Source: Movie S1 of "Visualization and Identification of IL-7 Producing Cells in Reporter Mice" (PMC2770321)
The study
The authors made BAC transgenic mice in which the Il7 promoter drives the cyan fluorescent protein ECFP without a signal peptide, so that it stays inside the cells that make it, and used them to look for sources of the cytokine IL-7.

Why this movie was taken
To watch T cells and reporter cells together in a living animal. CD8 central memory T cells, made in culture from OT-1xRAG−/− mice, were labelled with CFSE (green) and injected intravenously 24 h and 2 h before imaging. Skull bone marrow of an anaesthetised IL7promECFP mouse was filmed by two-photon microscopy. ECFP is shown in blue/cyan; red is Texas Red dextran injected to show blood vessels. White and yellow areas are not explained. Single panel. Methods give four z-planes 3 µm apart, one stack per minute. The printed clock runs from 0 to about 57 min 40 s over 45 frames, although the caption says 40 min. Scale bar 20 µm.

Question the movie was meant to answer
How do the transferred T cells behave over time, and where are they relative to the ECFP cells and vessels?

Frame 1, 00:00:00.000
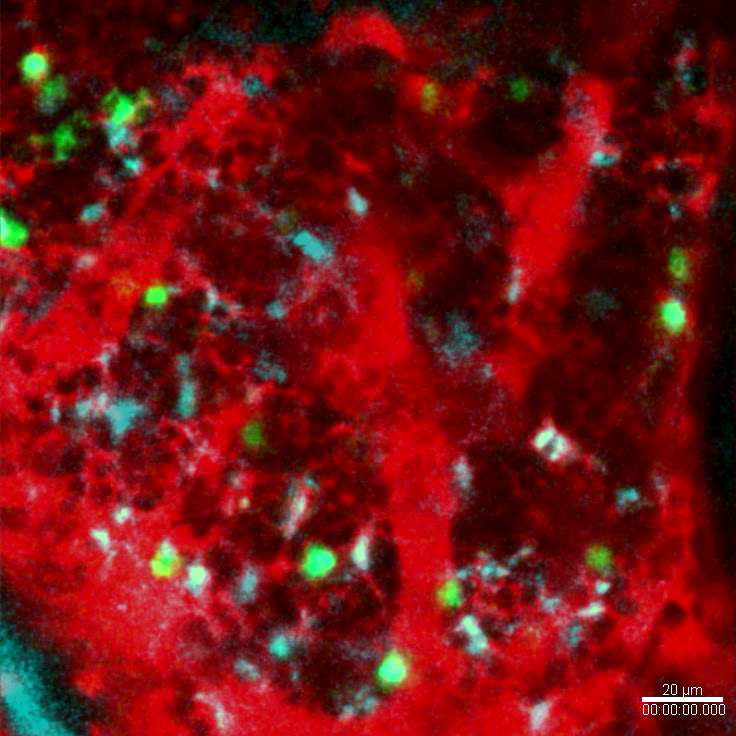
Skull marrow is packed haematopoietic tissue threaded by sinusoids, thin-walled vessels through which circulating lymphocytes enter. Among the blood cells sits a stromal network, and the Il7 promoter marks its likely IL-7 sources with retained ECFP, which reports promoter activity rather than where secreted cytokine goes. From other work, central memory CD8 T cells home here using selectins, VCAM-1 and CXCL12, and IL-7 supports their survival while IL-15 drives much of their slow turnover. The movie asks whether they crawl, pause or settle beside these cells.

Texas Red dextran fills broad, joining sinusoids and also seeps between marrow cells, leaving many as dark round shadows, so vessel borders are hard to draw in places. About fifteen CFSE-labelled T cells are scattered through the marrow, mostly rounded and roughly 8 µm wide; some lie against sinusoids, others in the parenchyma, and several touch ECFP-positive patches. Those patches are irregular or elongated, as expected of stromal bodies and processes, though cells bright in several channels may be autofluorescent macrophages. The broad signal at the lower edge is probably bone collagen. Rounded shape suggests resting or adherent T cells, but one frame cannot show motility, and overlap within a thin stack does not prove contact.

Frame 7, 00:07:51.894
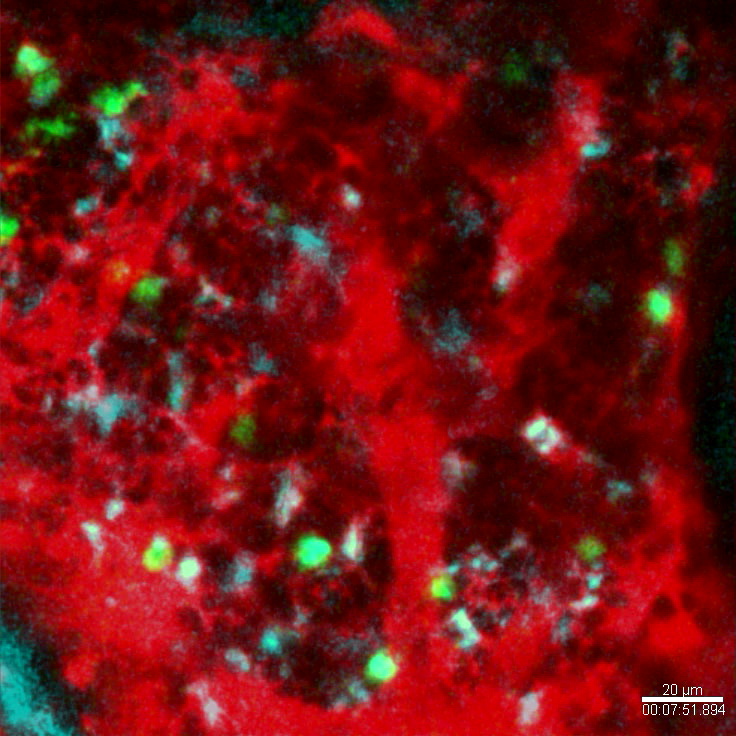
Most of the transferred T cells are holding their positions, probably anchored by integrins to vessel wall, stroma or matrix. The whole marrow drifts by about 2-3 µm; measured against their neighbours, most CFSE-labelled cells move only a micrometre or two in eight minutes, whereas naive T cells in lymph nodes cover about 10 µm per minute.

Two cells creep toward ECFP-positive neighbours. The T cell at the edge of the lower sinusoid shortens its centre-to-centre distance to the patch just outside the vessel from about 12 to 10 µm, and the faint T cell beside the upper right sinusoid shifts about 2.5 µm toward a small group of patches. At well under half a micrometre per minute this is closer to slow spreading or repositioning than to searching, and a change in depth could mimic part of it.

Staying put is not inactivity: in the upper-left cluster, one cell flattens into an irregular, elongated outline and another carries a clearer lobe, so their actin cortex is probably still remodelling. The cell beside the upper-left sinusoid becomes dimmer and broader, through a shape change or a shift in depth.

One faint CFSE-positive cell overlying the upper sinusoid is gone by about 2.6 minutes, and dextran occupies its place. It may have detached into the blood, but it could also have left the thin imaged stack.

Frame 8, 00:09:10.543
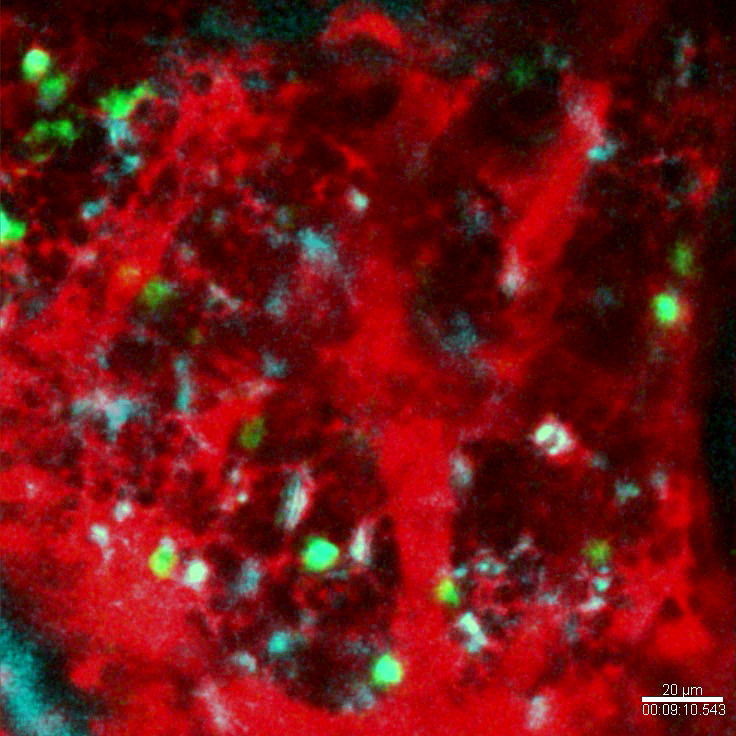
The T cells remain lodged in their niches over these 79 seconds. The whole marrow slides by roughly 2 µm, and the bright CFSE-labelled cells beside the central and lower sinusoids move with the vessels and the ECFP-positive patches, so almost none of that shift is crawling. A cell held by integrins to stroma or vessel wall would be carried along in this way.

The upper-left cluster is again the most active: its top cell has rounded up and stands more clearly apart from its neighbour, while the flattened cell stays irregular, with its signal in a curved band. Local actin remodelling without net travel would probably explain this, though a tilt in depth could contribute.

The dextran-filled sinusoid junction in the centre darkens while nearby elongated cells sharpen, which points to a slight focal shift rather than vessel constriction.

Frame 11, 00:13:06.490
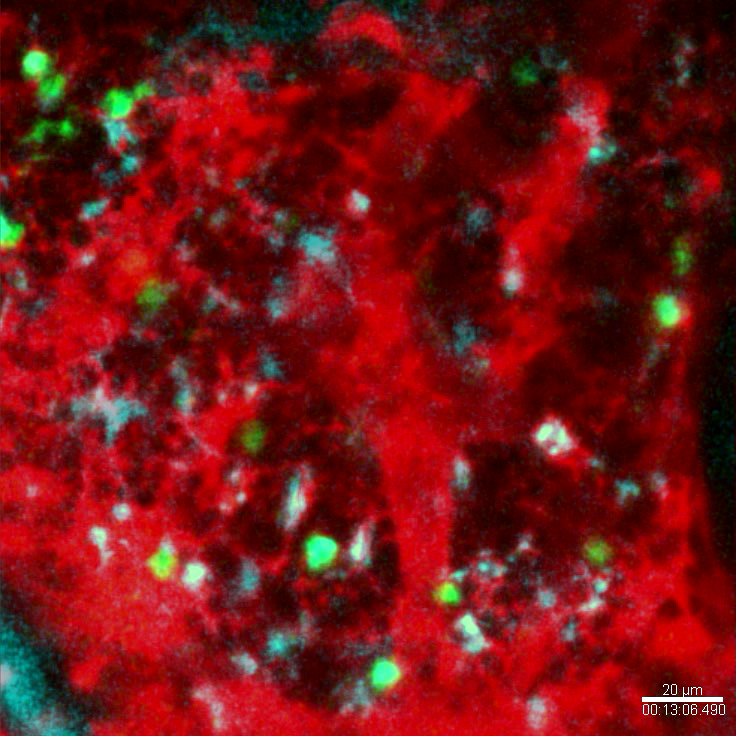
The T cells at the vessel edges are settling closer to ECFP-positive cells rather than roaming. Over about four minutes the cell at the margin of the lower sinusoid comes roughly another micrometre nearer its patch, to about 9 µm between centres, and the dextran overlapping it weakens, as if it were easing off the lumen side toward the stroma. This is slow enough for an adherent cell reshaping its footprint. A tilt of the thin stack could give the same picture, and crossing of the vessel wall is not shown. The faint cell beside the upper right sinusoid also continues its small shift toward its ECFP-positive neighbours.

In the upper-left cluster, the brightest part of the T cell on the ECFP-positive patch becomes a round body, while a lobe still reaches toward the sinusoid. The whole outline keeps its area and elongation, so this is a redistribution inside a stable shape, or a second cell behind the first, rather than a cell drawing itself in. The flattened cell nearby thins into two weaker pieces, which could be further spreading or partial loss from the imaged depth; fragmentation or death is not shown.

Most other CFSE-labelled cells keep their places to within about a micrometre. The dextran-filled channels change texture and edge sharpness, probably from tissue motion and depth rather than remodelling.

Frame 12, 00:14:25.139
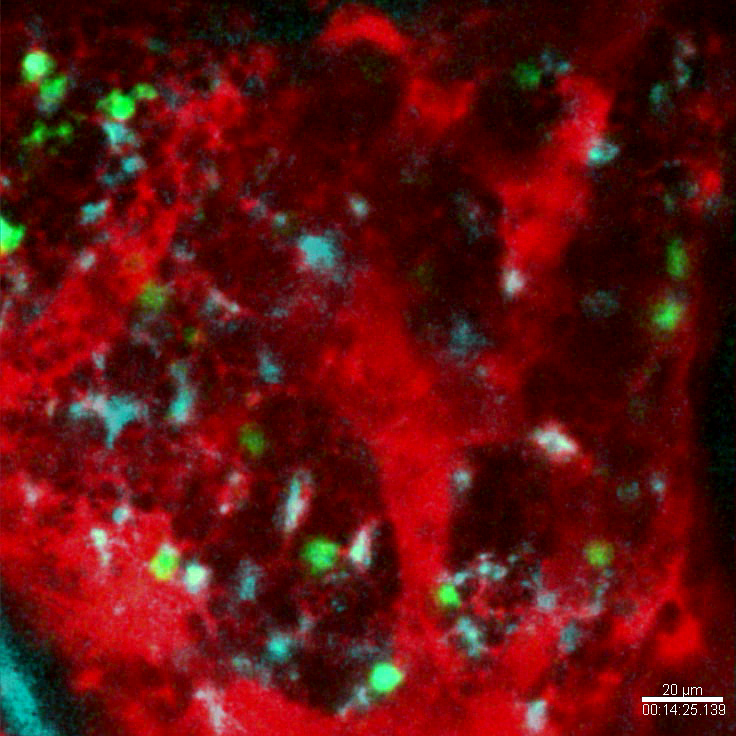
The T cells keep their niches for another 79 seconds, shifting by less than about a micrometre with the tissue. In the upper-left cluster, the cell on the ECFP-positive patch stays put, and its lobe has not been drawn in. It now stands out as a small knob on a narrow bridge, so a second cell behind it remains possible. The neighbouring flattened cell is still in weak, separate pieces.

The biggest change is probably in which depth of marrow is being sampled. In one step the dextran signal over the whole field falls by about a sixth, mostly in the parenchyma and upper central marrow, while the central sinusoid stays filled. This pattern argues against general clearance from blood; local flow changes cannot be excluded. ECFP-positive cells shift too: the large central patch looks more compact and loses its lower extension, while the left one shows a clearer branched outline, as expected of reticular stroma. Two of the brightest T cells, one beside the right-hand marrow edge and one next to the central sinusoid, dim at the same moment while others do not, which fits the same explanation.

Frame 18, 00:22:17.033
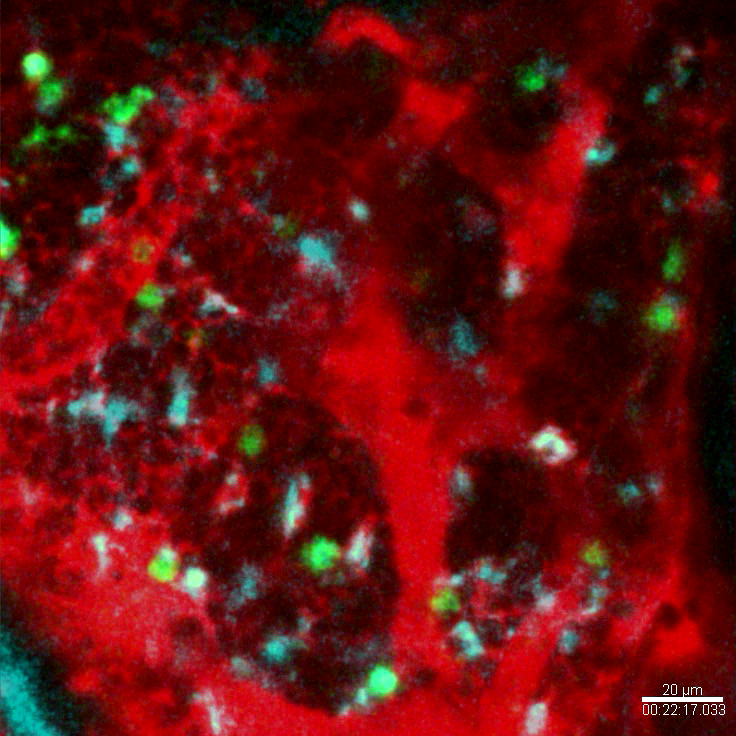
The T cells stay in their niches for nearly eight more minutes: most CFSE-labelled cells are still beside the same ECFP-positive patches and within about 1-2 µm of where they were. The T cell beside the upper right sinusoid changes most. It nearly doubles in brightness between about 16 and 20 minutes and now lies against a small group of ECFP-positive bodies, having moved roughly 5 µm toward them since the start. It is probably rising into the sampled depth as it edges along, so contact is likely but not proven.

The cell on the patch in the upper-left cluster loosens from a round body into an irregular outline that broadens into the knob on its sinusoid side, without leaving the patch. This fits probably actin-driven probing, though two overlapping cells remain possible. The flattened neighbour persists in pieces, with no further breakup.

The T cell beside the lower central sinusoid dims, broadens and shifts about 1-2 µm, perhaps sinking in depth rather than crawling. The central ECFP-positive cell briefly shows a thin process, more likely sampled than grown.

A small dextran-excluding spot, about 4-5 µm wide, becomes clear in the central sinusoid near 21 minutes and remains 79 seconds later, possibly an unlabelled blood cell held at the wall.

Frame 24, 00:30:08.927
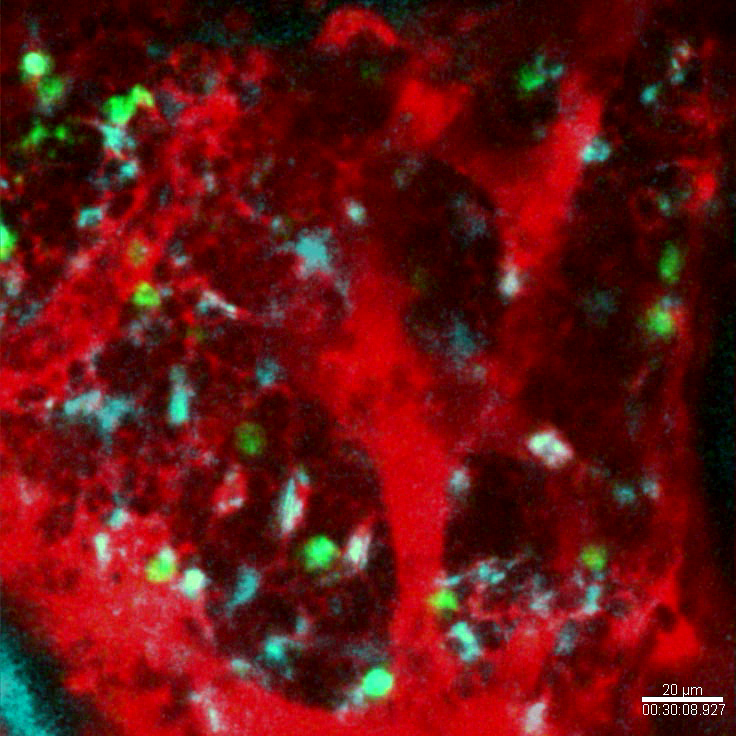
The transferred T cells are still lodged after 30 minutes: relative to the marrow's drift of about 1 µm, nearly all CFSE-labelled cells keep their neighbours. In the upper-left cluster, the cell on the ECFP-positive patch is again a compact body with a distinct knob on its sinusoid side. Together they cover about 100 µm², more than any single CFSE-labelled neighbour, and that area has hardly changed since the start. Two touching cells therefore look more likely than one deforming cell. The flattened neighbour remains in pieces.

Unlabelled blood cells are probably pausing in the sinusoids. In the central sinusoid, the dextran-excluding spot keeps its place until about 26 minutes and is gone by 27.5; fainter spots then appear nearby. In the right sinusoid, a dim core about 5 µm wide with a dextran-rich surround appears abruptly near 25 minutes, where the lumen had been evenly filled, and is still there at 30. Arrest and release at the wall would explain both, although a focal shift could also change which cells are seen.

The T cell beside the lower central sinusoid brightens and tightens again, while ECFP-positive bodies and dextran-outlined marrow cells nearby sharpen. Sampling depth explains this better than altered Il7 promoter activity.

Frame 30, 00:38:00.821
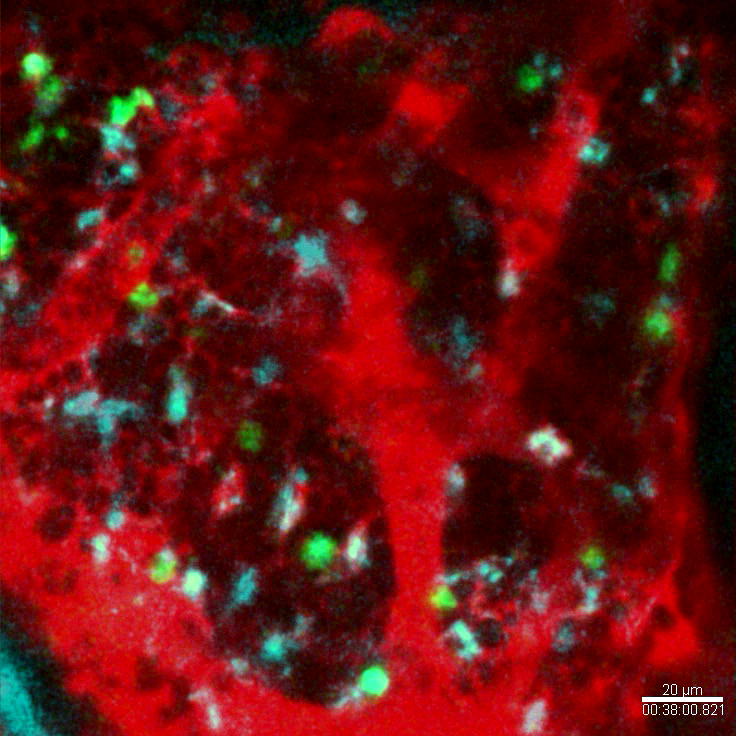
The T cells remain lodged at 38 minutes: after about 1 µm of tissue drift, the CFSE-labelled cells still sit beside the same ECFP-positive patches and vessel walls, which fits adhesive retention. In the upper-left cluster, the knob and body keep their paired arrangement, which again suits two touching cells. The neighbouring pieces draw into more compact spots without dispersing. The T cell beside the upper right sinusoid rounds up but stays next to its ECFP-positive neighbours, probably by retracting a small protrusion.

Unlabelled blood cells probably account for the main vascular change. In the right sinusoid, the dim core that appeared near 25 minutes keeps its place, and by 35 to 38 minutes it is set in a clear dextran-rich ring, as a cell arrested in the lumen and surrounded by plasma might look. The core is about a fifth dimmer than its rim and about 5 µm across; a wall fold or depth change is possible. Dark spots in the central sinusoid fade, while others show in the lower-left one. The left ECFP-positive patch again shows its branches, more likely resampled than regrown.

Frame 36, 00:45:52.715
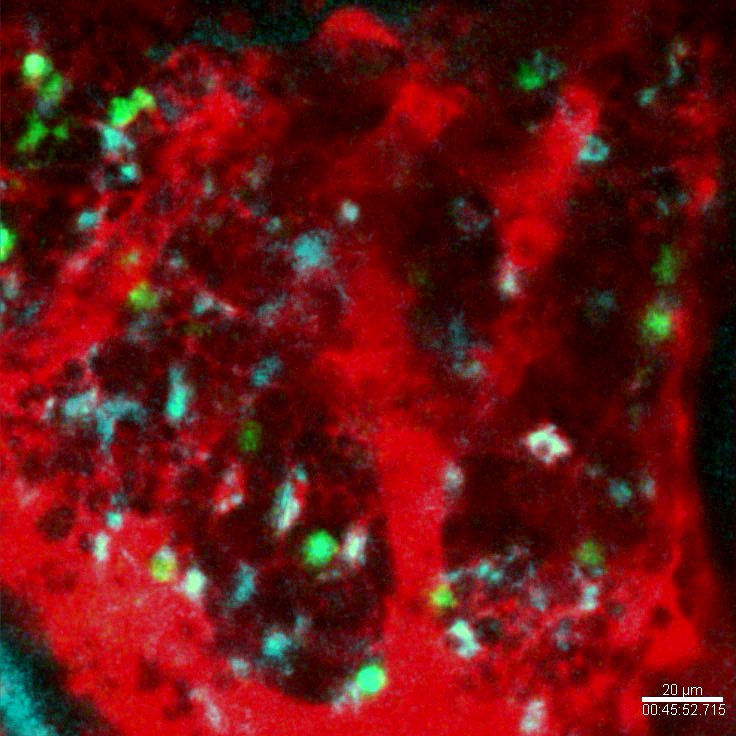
A CFSE-labelled T cell appears briefly in the lower sinusoid, giving the clearest sign so far of traffic alongside the lodged population. Near 44.6 minutes a compact, bright cell about 9 µm wide lies within the dextran-filled lumen or against its wall; it is absent 79 seconds before and after. A freely flowing cell would probably be smeared by the scan, so it may have slowed or tethered to endothelium before being carried off. It sits at the very edge of the field, though, so it could simply have moved out of view or out of the imaged depth. Neither its arrival nor its departure is resolved, and entry into marrow is not shown.

The other T cells keep their neighbours to within about a micrometre, including the paired body and knob in the upper-left cluster. The dim core in the right sinusoid has now lasted about twenty minutes with no loss of contrast, which fits a cell held firmly there, though a fixed feature of the wall would persist too.

Dextran has been spreading through the lower-left sinusoid since about 16 minutes, narrowing the dark septum across it, while a T cell beside it slowly dims. A slow drift in depth at that corner would explain both, but wider filling of the sinusoid is possible. The central sinusoid's upper arm and two right-hand T cells also dim, more likely from depth than from changes in flow or labelling.

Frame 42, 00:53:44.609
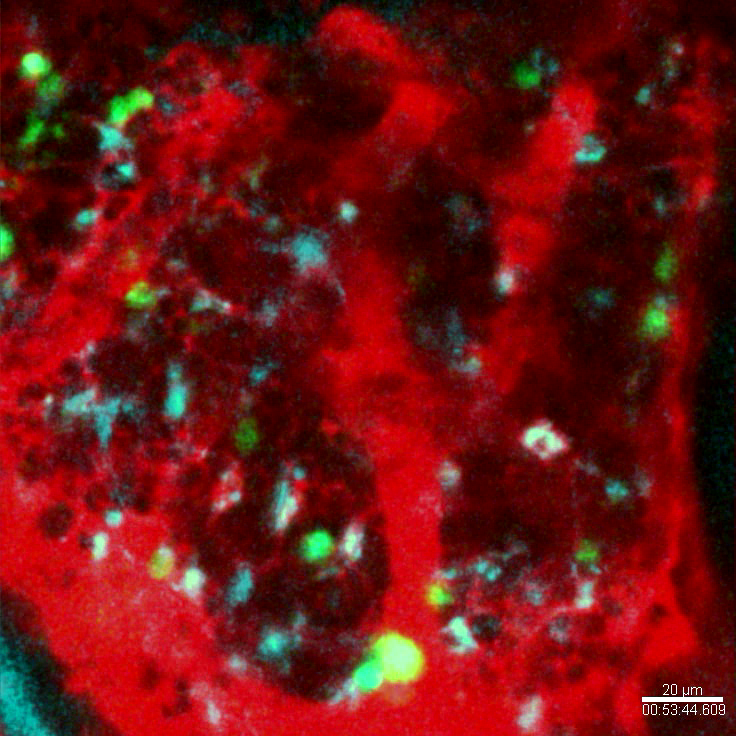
A large CFSE-bright cell appears in the lower sinusoid, touching or overlying the T cell lodged at its wall. It is absent at 52.4 minutes and fully present 79 seconds later, while the lodged T cell and nearby ECFP-positive cells keep their places and brightness, so a small focal shift is unlikely to have revealed it. Delivery by blood and capture on endothelium, probably through selectins and VCAM-1, is the likeliest explanation. Its compact outline suggests it is held or moving slowly, but one frame cannot separate these or show entry into marrow. A faint disc in the lumen about 9 µm away shows only now; it could be the same cell caught in another plane of the stack as it moved, or an out-of-focus companion.

The cell is about 12 µm wide, also by the shadow it casts in the dextran, against roughly 8 µm for the others. It could be a larger, heavily labelled T cell, broadened by signal saturation, or touching cells. Its signal in several channels could be bleed-through plus dextran, although an autofluorescent phagocyte is possible.

The other T cells stay lodged. The dim core in the right sinusoid is fainter but still present, so its release is not shown.

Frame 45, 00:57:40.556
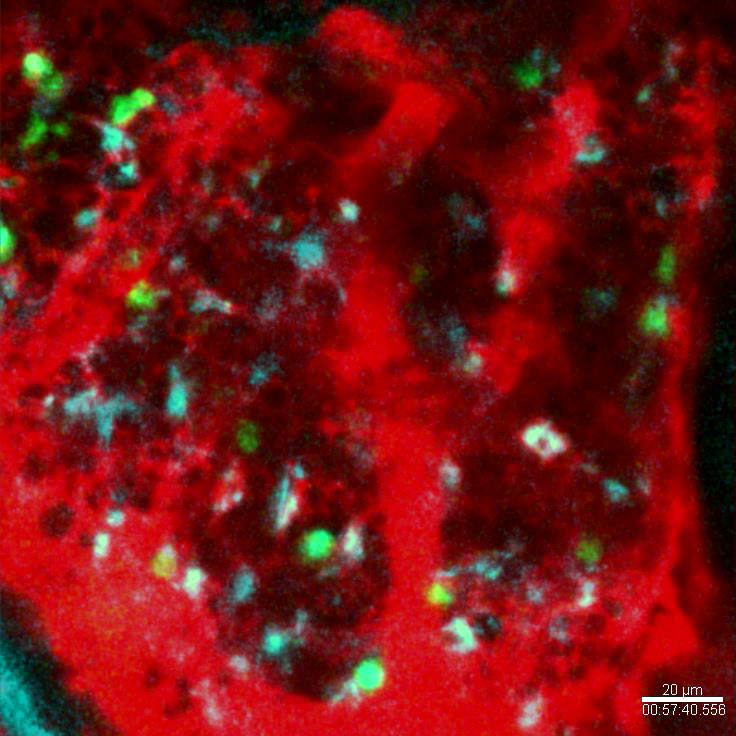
The large CFSE-bright cell is travelling along the sinusoid. It leaves the lodged T cell's side and advances into the narrower central sinusoid, by about 8 and then 10 µm over successive 79-second steps, and is gone by the last frame. If this is one cell, as its matching size and brightness suggest, its net speed of 6-8 µm per minute fits crawling on endothelium; patrolling monocytes in other vessels crawl at about 9-10 µm per minute [PMC8485030]. Typical selectin-mediated rolling, known from other vessels, is much faster, but brief jumps between pauses would look the same here.

At roughly 12 µm wide it nearly fills this channel, which is about 14 µm across, so squeezing against the walls may also slow it. It probably detached into flow, though it could have left the imaged depth; entry into marrow is not shown. A patrolling autofluorescent phagocyte remains possible.

The other CFSE-labelled cells keep their places beside vessels and ECFP-positive patches. Most transferred cells therefore stay lodged for nearly an hour, but proximity alone does not show that IL-7 holds them.

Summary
Skull marrow retains circulating memory CD8 T cells among sinusoids and stroma. In other work, VCAM-1 and CXCL12 draw them in, IL-7 supports their survival, and IL-15 drives most of their self-renewal [PMC7726109]. Here about fifteen CFSE-labelled cells sit against dextran-filled sinusoids and in the parenchyma, several touching or overlapping ECFP-positive patches. From 0 to 57:40 most keep the same neighbours once tissue drift is removed, moving only 1-3 µm. They are probably held by integrins. A few creep 4-6 µm, and two of these close on ECFP-positive patches, mostly in the first 15 to 20 minutes. In the upper-left cluster, a body and knob of constant total area, larger than any single neighbour, is probably a touching pair. The ECFP patches stay put, as stroma should; their apparent branching changes mostly reflect sampling depth, which steps at 14:25. Traffic is rare: a faint cell vanishes by about 2.6 minutes, another appears for one frame near 44.6 at the field's edge, and a large CFSE-bright cell appears at 53:44, moves along the sinusoid and is gone at 57:40. Unlabelled cells probably lodge too: a dextran-poor core in the right sinusoid appears near 25 minutes and lasts about half an hour.

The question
The movie answers this partly. Behaviour is clear: frames 00:00, 22:17, 45:52 and 57:40 show mostly sessile T cells, with a passing minority seen near 44.6 and from 53:44 to 56:22. Location is clear only as proximity: some cells lie at sinusoid walls, several lie beside ECFP patches (upper-left cluster, top right, lower sinusoid), and others have neither close by. The companion Movie S2 shows this same field with eight sites circled, most of them T cells beside ECFP-positive cells, and its caption says T cells leave the blood; no complete crossing of a vessel wall is resolved here. A thin stack cannot prove contact, leaked dextran blurs vessel borders, and no comparison shows that T cells prefer ECFP cells over chance. ECFP marks producers, not secreted IL-7, so dependence on IL-7 is untested. Cells from the 24 h and 2 h injections share one label, so residence time is unknown.

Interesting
The T cell at the lower sinusoid edge ends about 4 µm nearer an ECFP-positive patch, from 12 to 8 µm between centres. About 3 µm of this comes by 13:06, before the depth step, and the dextran overlapping the cell weakens meanwhile. The T cell beside the upper right sinusoid also moves about 5 µm toward ECFP-positive bodies. They could be creeping from vessel wall toward a stromal niche. Confidence is moderate for the first and low for the second, since depth or patch shape could mimic this. Deeper stacks, drift-corrected tracking and CXCR4 or integrin blockade would test it.

The large cell travels 6-8 µm per minute by the printed clock, or about 8-10 if stacks were one minute apart; either is close to the 9-10 µm per minute of patrolling monocytes in other vessels [PMC8485030]. It may be an activated T cell crawling on endothelium or an autofluorescent patrolling phagocyte. Its movement is fairly certain; its identity is not. Faster imaging, spectral separation and a genetic T cell label would help.

Some cells bright in several channels, including the persistent ring-shaped cell right of the central sinusoid, may be macrophages that are autofluorescent or have taken up dextran, rather than IL-7 producers. Confidence is moderate to low. Imaging before dextran, ECFP-negative littermates and macrophage staining would separate these.

